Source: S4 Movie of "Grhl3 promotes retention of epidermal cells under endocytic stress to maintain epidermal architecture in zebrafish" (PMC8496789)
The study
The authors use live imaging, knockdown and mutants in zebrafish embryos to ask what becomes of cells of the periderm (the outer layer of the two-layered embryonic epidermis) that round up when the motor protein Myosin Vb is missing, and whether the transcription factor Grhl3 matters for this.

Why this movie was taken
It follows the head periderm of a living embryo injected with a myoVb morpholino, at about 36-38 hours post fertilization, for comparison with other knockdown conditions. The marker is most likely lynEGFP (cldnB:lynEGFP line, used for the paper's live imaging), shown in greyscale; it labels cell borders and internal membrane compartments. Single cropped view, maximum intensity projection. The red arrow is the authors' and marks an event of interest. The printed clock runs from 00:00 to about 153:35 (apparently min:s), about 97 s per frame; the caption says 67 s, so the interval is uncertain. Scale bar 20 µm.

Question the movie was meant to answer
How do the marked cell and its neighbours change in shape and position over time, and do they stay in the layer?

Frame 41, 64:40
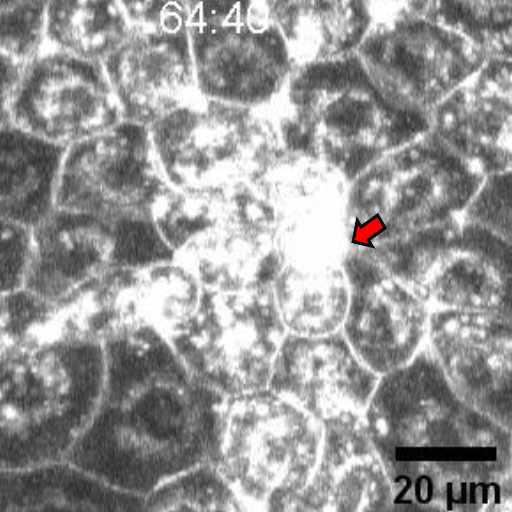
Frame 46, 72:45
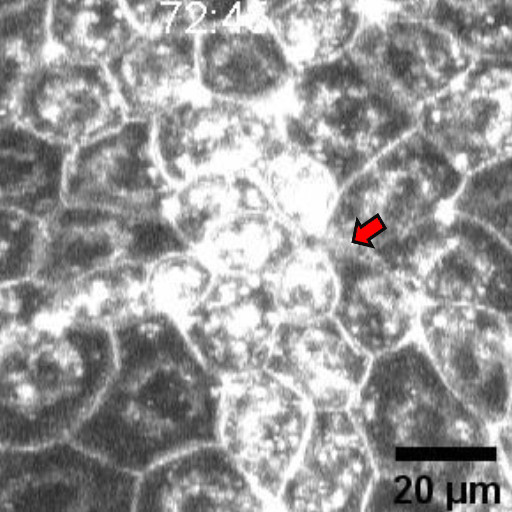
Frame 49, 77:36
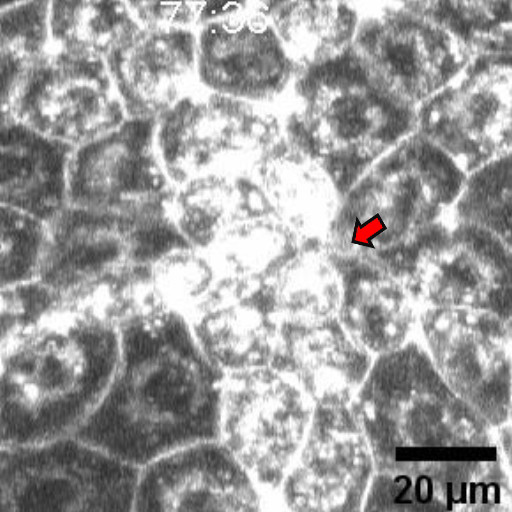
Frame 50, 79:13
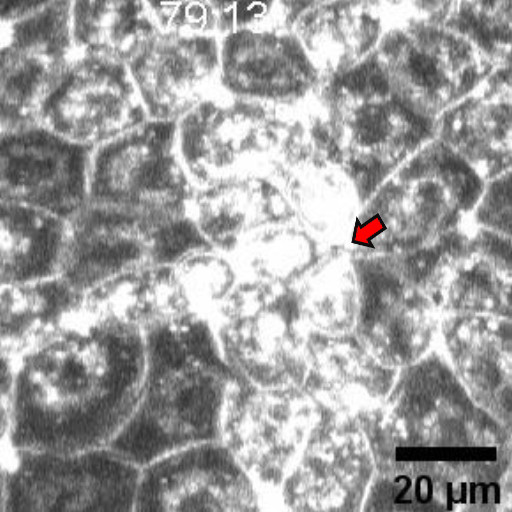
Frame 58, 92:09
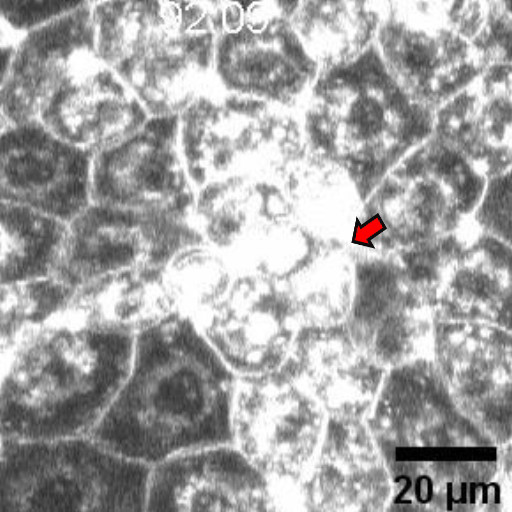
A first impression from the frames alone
Remaining neighbours become rounder and far brighter after the marked cell is lost. Seen: before frame 41 these cells still show internal texture. After the loss the neighbour beyond the site is bright at once, the cluster-side neighbour saturates by about frames 50-58, and the arrow-side neighbour brightens later, while the darkest flat cytoplasm barely changes until about 120 minutes. Inference: closure may compress and thicken the neighbours, they may take up membrane from the lost cell, or loss of one cell may push the next toward rounding. Extrusion could then spread the load locally rather than remove it. Focus changes and general brightening compete.

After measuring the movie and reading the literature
Neighbours brighten and one shrinks around cell loss
When one rounded skin cell drops out of a fish embryo lacking Myosin Vb, all three tracked cells beside the gap brighten, but so does a fourth that does not touch it, and the one neighbour that could be outlined well was already round and shrank; the authors' own caption already says the neighbours round up into a cluster.

The test that matters, many extrusions against matched rounded cells with total signal from z-stacks, cannot be run here: there is one event, in a clipped maximum projection. Two results also speak against a simple effect of the loss. A rounded cell that does not touch the gap saturates as strongly and started earlier, and the one neighbour that could be outlined well was already round and already shrinking before the loss.

What is seen is this. The marked cell rounds, brightens and comes away between frames 41 and 43. All 3 tracked cells beside the gap then saturate, the arrow-side one last. With ROI positions jittered, their saturated fraction rises by 0.42-0.64; the non-bordering cell L rises by 0.39, and four other bright rounded cells by 0.09 or less. The darkest flat cell stays unchanged until about 120 minutes. So four cells brighten, and three of the four border the gap. Whether another, cell E, also touches it is unclear; it does not brighten much.

The details soften the claim. The movie brightens throughout. At a smaller radius the cluster-side excess over trend equals that of a distant cell. The beyond neighbour begins at frame 40, when the leaving cell overlies it. The arrow-side cell's circularity was 0.97 before and 0.95-0.96 after; its area fell from 231 to 198 um2 before the loss and to 136 um2 by frames 45-49, a 31% drop across the loss against 7-13% in three comparison cells. Its summed projected signal fell, so no added membrane is required, though clipping and projection weaken that inference.

Other movies split. In double-morphant S2 one neighbour contracts, nearly doubles in brightness and is lost. In S1, a myoVb morphant at a later stage, none of three neighbours clearly brightens after a collapse.

The source already reports the biological part: its caption says neighbours round up, are not extruded and form a cluster, and the text discusses cascades in double morphants. The figures viewed, including S3 and S4 Figs, do not plot neighbour brightness or area after a loss. The earlier paper on the same mutant, PMC4169241, explains small rounded cells loaded with lynEGFP vesicles without any extrusion.

I read the brightening as real in this event, partly local, and best explained by a patch that is already rounding and contracting, exaggerated by display clipping. That the loss drives it is possible, about 30%, and untested. What remains new is the order of brightening and the shrinkage of one neighbour, too little to count as a finding.

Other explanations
1. General brightening and clipping alone: whole movie rises, R2 far away rises from 143 to 208, at small radius cluster-side excess equals R2. Against: 4 bright rounded cells and the flat cell barely change over the same frames. About 15% as sole cause; a certain contributor.
2. Overlap by the leaving cell in projection: fits the beyond neighbour's start at frame 40. Against: brightness persists long after frame 43. Under 10% overall, likely in the first frames.
3. Uptake of the lost cell's membrane: no fragments seen entering neighbours, L brightens without contact, arrow-side summed signal does not rise by frame 49. About 5%; needs photoconversion or z-stacks, not possible here.
4. Loss triggers contraction of the next cell (relay): for it, order and 3 of 3 bordering cells, and one S2 neighbour that contracts, brightens and leaves. Against it, L and the arrow-side cell began before the loss, and S1 is negative. About 30%; it is the causal form of the best explanation, overlapping it. The needed test, many events against matched rounded cells without extrusion, cannot be run.

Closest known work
PMC8496789 (opened; the source and nearest): same movie, same neighbour rounding and retained cluster. Not there: brightness, order, area.
PMC4169241 (opened, passages read): same mutant and lynEGFP line; rounding from 36-48 hpf, smaller cells, growing lynEGFP vesicles. No neighbour-of-extrusion analysis in the passages read.
PMC10108703 (abstract only): Drosophila EGFR mutants, one apical extrusion starts a cascade; there cells are shed.
PMC12185762 (abstract only): crowding triggers apical membrane internalisation and shrinkage; no extrusion trigger.
PMC5665469 (abstract only): actomyosin ring force in zebrafish extrusion.
Left as new: only the order of brightening and the shrinkage of one already round neighbour, in one event.

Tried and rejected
Fixed ROIs: sideways jumps of about 22-26 px at frames 40-41 and 49-50, so tracks were keyframed. Medians: useless near saturation, so the 25th percentile and saturated fraction were used. Automatic outlines of the cluster-side cell, and of the arrow-side cell at frame 8, were unreliable. A second S2 neighbour ROI straddled bright borders and is not used. The early S1 patch gave no clean event. Membrane uptake: no fragments seen, but a projection cannot exclude it. S6, S7 and S8 not opened: captions describe basolateral projections in other genotypes, not myoVb morphant extrusion.

